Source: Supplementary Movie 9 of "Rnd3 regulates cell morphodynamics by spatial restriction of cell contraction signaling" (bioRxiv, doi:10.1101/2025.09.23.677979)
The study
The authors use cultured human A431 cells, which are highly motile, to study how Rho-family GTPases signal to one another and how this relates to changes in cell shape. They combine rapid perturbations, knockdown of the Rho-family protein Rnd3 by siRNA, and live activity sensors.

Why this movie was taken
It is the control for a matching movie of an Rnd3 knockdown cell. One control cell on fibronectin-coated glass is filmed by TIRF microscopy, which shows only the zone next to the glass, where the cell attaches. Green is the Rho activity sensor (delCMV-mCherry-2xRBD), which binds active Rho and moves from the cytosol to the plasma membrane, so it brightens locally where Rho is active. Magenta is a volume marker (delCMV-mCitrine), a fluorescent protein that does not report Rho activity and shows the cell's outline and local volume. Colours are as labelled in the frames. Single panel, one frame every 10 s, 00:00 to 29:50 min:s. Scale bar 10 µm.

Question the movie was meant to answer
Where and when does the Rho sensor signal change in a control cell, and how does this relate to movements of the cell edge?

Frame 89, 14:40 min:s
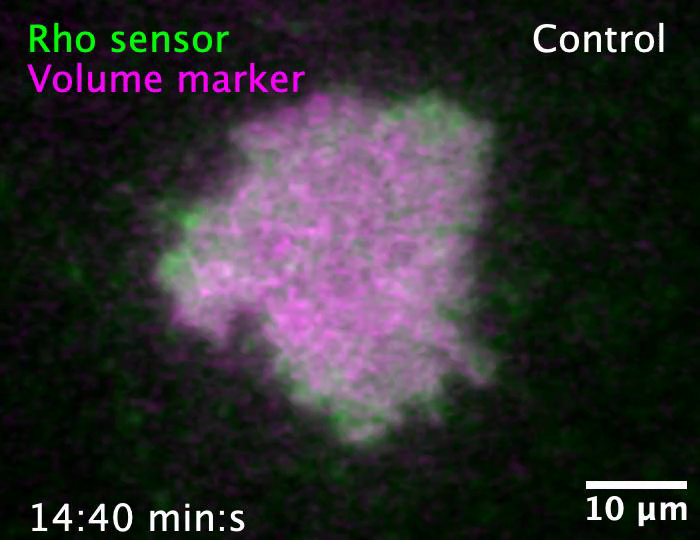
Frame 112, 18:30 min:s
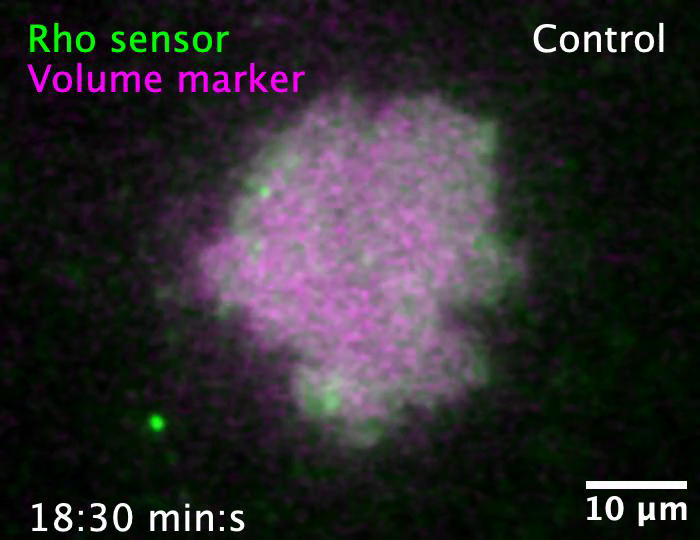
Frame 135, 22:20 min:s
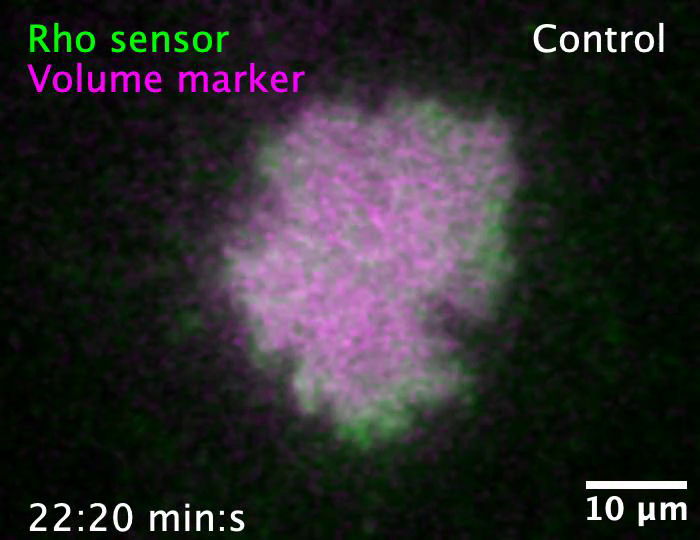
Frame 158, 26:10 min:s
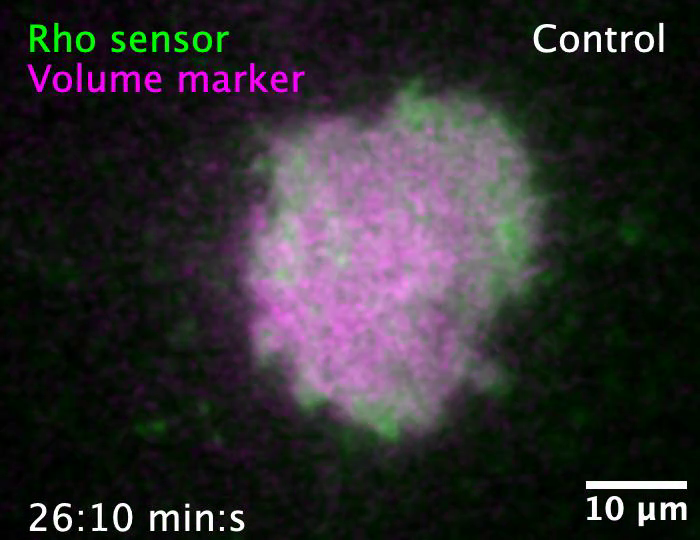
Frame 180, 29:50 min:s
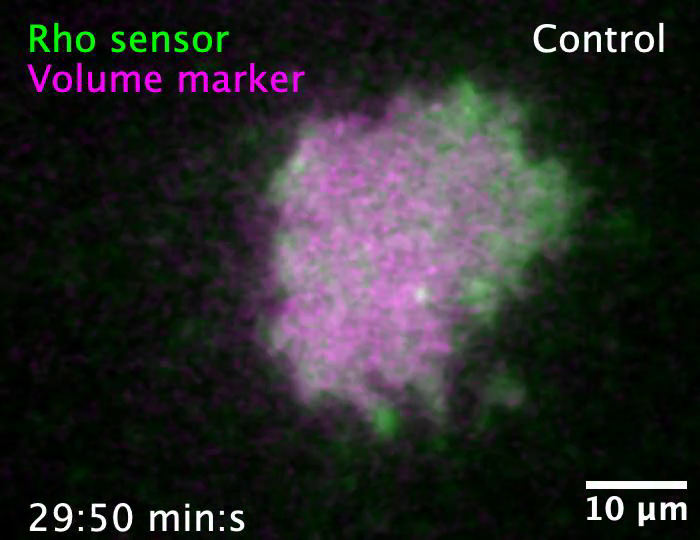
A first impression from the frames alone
Rho enrichment moves from the trailing side to the advancing side, ending with a Rho-rich front and Rho-poor rear. Frames show: until about 17:00 the strongest Rho foci are on the left, retracting side. At 29:50 the Rho sensor dominates the right flank and top-right edge, while the left half is mostly volume-rich although the contact area has shifted rightward. Established knowledge: Rho-myosin activity is usually placed at the rear, though protrusion-retraction cycles also carry Rho at the front. Inference: as polarity settles, the excitable Rho system may become front-localised, perhaps downstream of earlier Rac activity, leaving the rear relatively quiet. A thin front with less volume marker could exaggerate the contrast.

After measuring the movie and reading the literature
Apparent Rho-rich front comes mostly from volume marker
In this one crawling cell the colour balance does turn greener at the advancing side, but the Rho sensor there stays level: a Rho patch is lost at the rear, and then the comparison dye dims at the front and brightens at the rear, a colour shift also seen in one cell that carries no Rho sensor.

The decisive test, a binding-dead sensor in several control cells, cannot be run: there is one control cell with Rho sensor and volume marker. The conclusion is about that cell.

The first reader saw Rho move from the trailing to the advancing side. I separated the colours and followed the rim on the right (advancing) and left (trailing) sides over 180 frames. As a ratio the shift is real: slightly left-rich before frame 108, about 1.3 right against 1.0 left at the end, in 9 of 9 mask and width combinations.

The sensor alone does not make this move. On the right it stays at 0.89-0.96 of the cell mean in 15 of 15 time blocks. On the left it falls when the Rho-bright extension retracts near 17-18 min, then recovers. What lasts is a fall of volume marker on the right and a rise on the left, which supply about three quarters to nine tenths of the final shift, depending on the baseline. The last frame is brighter on the right than those before it.

Some measurements go against this. Compared with frames 73-108 the sensor contrast does rise a little, and a narrow rim drawn from the volume marker leaves a right-side excess. A steady sensor over less volume may also mean a larger membrane-bound share.

The timing gives no sign of settling polarity: the cell travels right throughout. In 0 of 2 other Rho-sensor movies is Rho richer in front; Movie 8 is rear-rich in 6 of 6 blocks, while Movie 10 travels too little to be a strong test. Most telling is Movie 4, one cell with two inert fluorophores. Along its travel the mCherry/mCitrine ratio rises at the front from +0.09 to +0.37 log2, and again mCitrine falls while mCherry is flat. So this pattern can arise without a Rho sensor. It is not a general front bias, since the authors' 20 inert control cells average to zero. The physical cause, such as a thinner front, cell body position or illumination, is untested, and light outside the left edge does not fit the cell-body idea well.

The paper shows this cell in Fig. 6b, with Rho at the left edge before retraction and at the right edge in a pause, and states that stable front-back gradients were not seen. Front-edge Rho and ratio artefacts at thin edges are known. What remains is ordinary edge Rho plus a volume-marker effect.

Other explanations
A. Real move of Rho to the front as polarity settles. For: robust ratio shift; narrow-band and volume-mask sensor excess; sensor change from 73-108 excludes zero. Against: right sensor never rises above its earlier range, left recovers, rightward travel precedes the shift, 0 of 2 other Rho movies agree. About 0.10.
B. Fixed illumination or colour tilt. For: Movie 4 keeps a ratio contrast of 0.30-0.43 log2 on one image axis in 6 of 6 blocks; Movie 9's core is right-rich throughout, 0.94-0.99 vs 0.85-0.90. Against: a fixed tilt gives an offset, and Movie 9's core does not step when the rim does. In fixed image directions (right, upper), Movie 4's tilt favours the other fluorophore. About 0.10.
C. Ordinary Rho during pauses or retractions on the right flank. For: the paper's reading of this edge (Fig. 6b, cyan arrow). Against: after frame 112 right-flank sensor is 0.90 protruding, 0.91 still, 0.88 retracting; pooled right- or left-sector sensor correlations with velocity are at most about 0.2. About 0.05 for the sustained pattern.

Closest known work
Nearest: PMC10724141 (opened; same group, A431, TIRF, Rho sensor and volume marker): Rho enriched in retraction, depleted in protrusion; also shows that volume changes alter the TIRF signal and corrects for them. Same system and hazard; it does not claim a lasting front-Rho state.
PMC4766498 (opened; fibroblasts): a RhoA gradient several µm wide from the edge at steady state, returning at the leading edge when protrusion stalls. Front-edge Rho is known.
PMC7380942 (opened; MDA-MB-231): Rho/Rac oscillate in front, stable high RhoA at rear, opposite to the claim.
PMC8418531 (opened): false ratio gradients at thin edges, from noise and background; related, not the same cause.
Left as new: only the split of this cell's ratio shift into sensor and volume parts.

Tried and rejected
Splices or repeats: smooth frame differences. Saturation: almost none. Background decay: 44 to about 17 by frame 41 and near 11-13 by 101-111, too early for a step at ~105. Mask and width: ratio robust, sensor contrast not. Fixed tilt alone: core ratio steady; core position fits show no clear step. Edge-velocity coupling: weak. My first statement that Movie 4 has the opposite fluorophore sign was true for image directions only; along its travel the sign is the same.

